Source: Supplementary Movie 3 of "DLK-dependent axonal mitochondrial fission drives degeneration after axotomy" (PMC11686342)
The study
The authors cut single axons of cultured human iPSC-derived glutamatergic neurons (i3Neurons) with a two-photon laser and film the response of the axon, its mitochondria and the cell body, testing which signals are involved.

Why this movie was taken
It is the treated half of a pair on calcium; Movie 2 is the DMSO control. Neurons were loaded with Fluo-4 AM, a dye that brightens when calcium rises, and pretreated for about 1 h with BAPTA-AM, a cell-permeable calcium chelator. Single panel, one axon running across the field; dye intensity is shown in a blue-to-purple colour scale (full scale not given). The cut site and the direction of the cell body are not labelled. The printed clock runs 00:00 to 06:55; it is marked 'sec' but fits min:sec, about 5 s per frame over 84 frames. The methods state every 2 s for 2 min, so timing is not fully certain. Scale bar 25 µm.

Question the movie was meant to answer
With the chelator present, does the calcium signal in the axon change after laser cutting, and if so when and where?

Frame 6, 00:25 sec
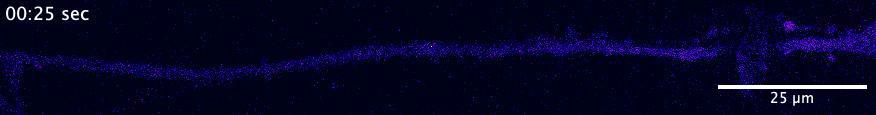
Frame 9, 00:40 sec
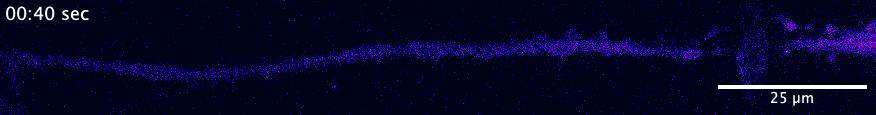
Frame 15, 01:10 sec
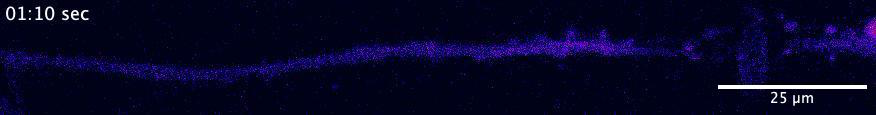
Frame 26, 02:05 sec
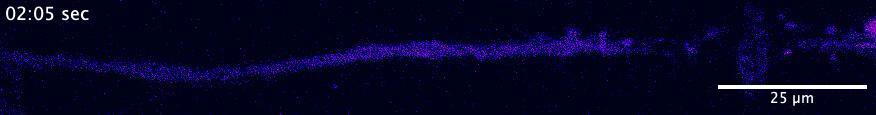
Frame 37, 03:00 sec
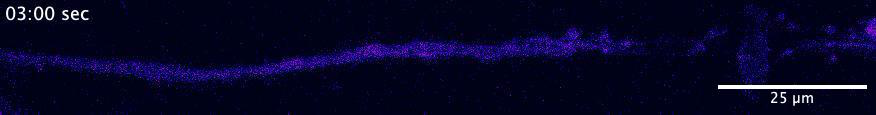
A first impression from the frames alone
The calcium crest travels at near-constant speed without fading, which simple buffered diffusion does not readily predict. Seen (notes and sheets): Fluo-4 crests at about 20-30 µm near 01:00, 50-60 µm near 02:30, 80-90 µm near 03:55 and 110-120 µm near 05:10. Successive 30 µm steps therefore take about 90, 85 and 75 s (roughly 0.33-0.4 µm/s), with no slowing. Crest heights are about 2.7, 2.2, 2.7 and just over 2 times rest, so there is no steady loss. Known: after a brief point source, diffusion gives peak times that grow with distance squared and heights that fall. Pump removal can make the timing more linear, but only by attenuating the distant peak further. Inference: near-linear timing together with little attenuation suggests something is added on the way. Candidates are a slow self-sustaining calcium wave (local entry or store/mitochondrial release once BAPTA fills), a slow spread of sodium or depolarisation that reverses sodium-calcium exchange, or a bolus of dye-rich cytoplasm moving along the axon. The earlier notes favoured BAPTA-carried diffusion; this pattern weakens that as the whole explanation. A prolonged source, uneven thickness and coarse crest times are the main caveats. If frames were really 2 s apart, the speed would be about 2.5 times higher but still near constant.

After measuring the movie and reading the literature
Chelated cut axon: slow, smeared calcium rise
In one cut human axon loaded with a calcium chelator, the calcium signal spreads slowly away from the cut over about 100 µm; its peak moves at a roughly even pace and barely fades, but the rise smears out and its pace is uneven, and neither plain diffusion nor a steady self-sustaining wave fully fits.

First, the limits. This is one axon in one movie (1 of 1), with no second BAPTA Fluo-4 recording, no calcium-insensitive dye and no blockers. And the simple passive models I favoured do not reproduce all of it.

When a neurite is cut, calcium floods in through the open end. In the untreated control, 9 of 9 positions from 8 to 141 µm peak within three frames. With BAPTA the same injury gives a slow, ordered rise. The question was whether its steady pace and undiminished height imply more than diffusion.

For the peaks, the first reader was largely right. They move from 45 s at 15 µm to 280 s at 105 µm, about 0.37 µm/s on the printed clock, and 10 of 11 positions reach at least 2.5 times rest; the farthest reaches 1.8. But peaks are soft markers here: plateaus are long, bins share fluctuations, and all fall together after about 285 s. With the shared part removed, linear and squared-plus-offset timing fit about equally.

The rise is not steady. Half-rise advances at about 0.5 µm/s to 75 µm, 0.25 to 85 µm, then about 1 µm/s. It broadens from 15 to 145 s by 85 µm, then narrows to 75 s. Broadening argues against one constant-speed wave: synthetic waves kept their shape (2 of 2), while simulated diffusion broadened in 18 of 18 cases and could give near-linear peak times. Against diffusion, none of those 18 matched the half-rise exponent (0.5-1.4 v 2.2), and nothing passive predicts the sharp distal rise.

Height is also awkward. One-gain passive models explain little (R2 0.36); free gains reach 0.80-0.87, while a travelling shape reaches 0.70 and 0.90. Uneven gain is plausible: control positions vary from 1.9 to 8.5 times rest, the tallest BAPTA responses sit on a thickened stretch, and BAPTA evens out and delays calcium transients in snail neurons. Sliding dye is unlikely because texture stays put.

The paper's Fig. S1c shows the mean of six cells, with BAPTA rising slowly to about twice rest; I found no distance or speed. Its 2 s axis conflicts with the movie clock; at 2 s the peak speed is about 0.9 µm/s. Fronts after cutting are known without chelator, and faster.

I judge chelator-slowed passive spread about even odds as the whole story, with roughly one chance in four that calcium is added on the way. The cause is untested.

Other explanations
1) Passive spread plus added distal calcium (local entry, Na/Ca exchange reversal, store or mitochondrial release): about 28%. For: 10 of 11 bins do not fade, steep near-together rise at 85-114 µm near 160-190 s, speeding up there, better wave-shape fit. Against: no blocker, one axon; the boost region includes the thickened stretch.
2) Constant-speed regenerative wave: about 6%. For: linear peaks, best numerical fit of the shapes tried. Against: rise widens nearly tenfold to 85 µm, half-rise speed varies 0.25-1 µm/s; synthetic waves give exponent 1.03-1.07 v 2.2.
3) Moving dye-rich cytoplasm or swelling alone: about 5%. For: thickening at 85-95 µm. Against: texture does not move; brightness rises about 2.4-fold with slight widening.
4) Focus or shared fluctuation as main shaper of the distal peaks: about 7%, likely a contributor. For: shared dips, common late fall. Against: ordered rise over about 100 µm.
5) Several neurites in the bundle responding at different times: about 4%; a strand at 25-35 µm brightens again late. Not separable.

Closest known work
Nearest, opened (passages): PMC1885971, snail neuron somata. Same: injected BAPTA makes calcium transients more uniform in size and delays their peak; fitted by diffusion, uptake and extrusion. Differs: soma, depolarisation, no cut. Left as new: the same kind of effect followed along about 100 µm of one cut human axon.
PMC4335178 (opened, passages): BAPTA is a mobile buffer; even mobile buffers slow spread relative to free calcium. No axon cut.
PMC8706492 (opened, passages): review of Ziv and Spira, front of 11-16 µm/s (printed 'pm/sec') after axon transection in Aplysia; possible store reinforcement. About 30-fold faster on the 5 s clock, about 12-18-fold on a 2 s clock; no chelator.
PMC11379402 (opened, passages): fly neurons, soma calcium 10-15 s after axon cut, voltage-gated channels needed, no ER depletion found. No chelator.
PMC3264548 (opened, passages): calcium waves within seconds of axotomy in fly larvae.
PMC8973397 (opened, passages): immediate influx, then late influx after hours, in cut DRG axons.
Ten searches found no paper tracking a post-cut calcium front in a BAPTA-loaded axon.

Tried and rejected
Lamp drift: scar flat. Moving bolus: texture stationary. Linear diffusion with pump, one gain: R2 0.36; with advection 0.59. Saturable mobile buffer: 0.36, or 0.87 with gains 0.3-3; time-limited search, so not proof of failure. Reading the overall half-rise exponent of about 2 as proof of diffusion: dropped, because simulated diffusion gave 0.5-1.4 and the pace rises beyond 85 µm. Matching S1b to a frame to settle 2 s v 5 s: unresolved. Movie 5 mitochondria as a front marker: area half-times 135-160 s for most at 12-59 µm (one 215 s), 145-190 s at 72-78 µm (270 s at 82 µm), 220-255 s at 91-104 µm, but 195 s at 122 µm and confounded by fading.
Needed but cannot be run here: second BAPTA axon, co-dye, blockers, calibrated raw data. Not run: bootstrap of half-rise exponents by distance range.

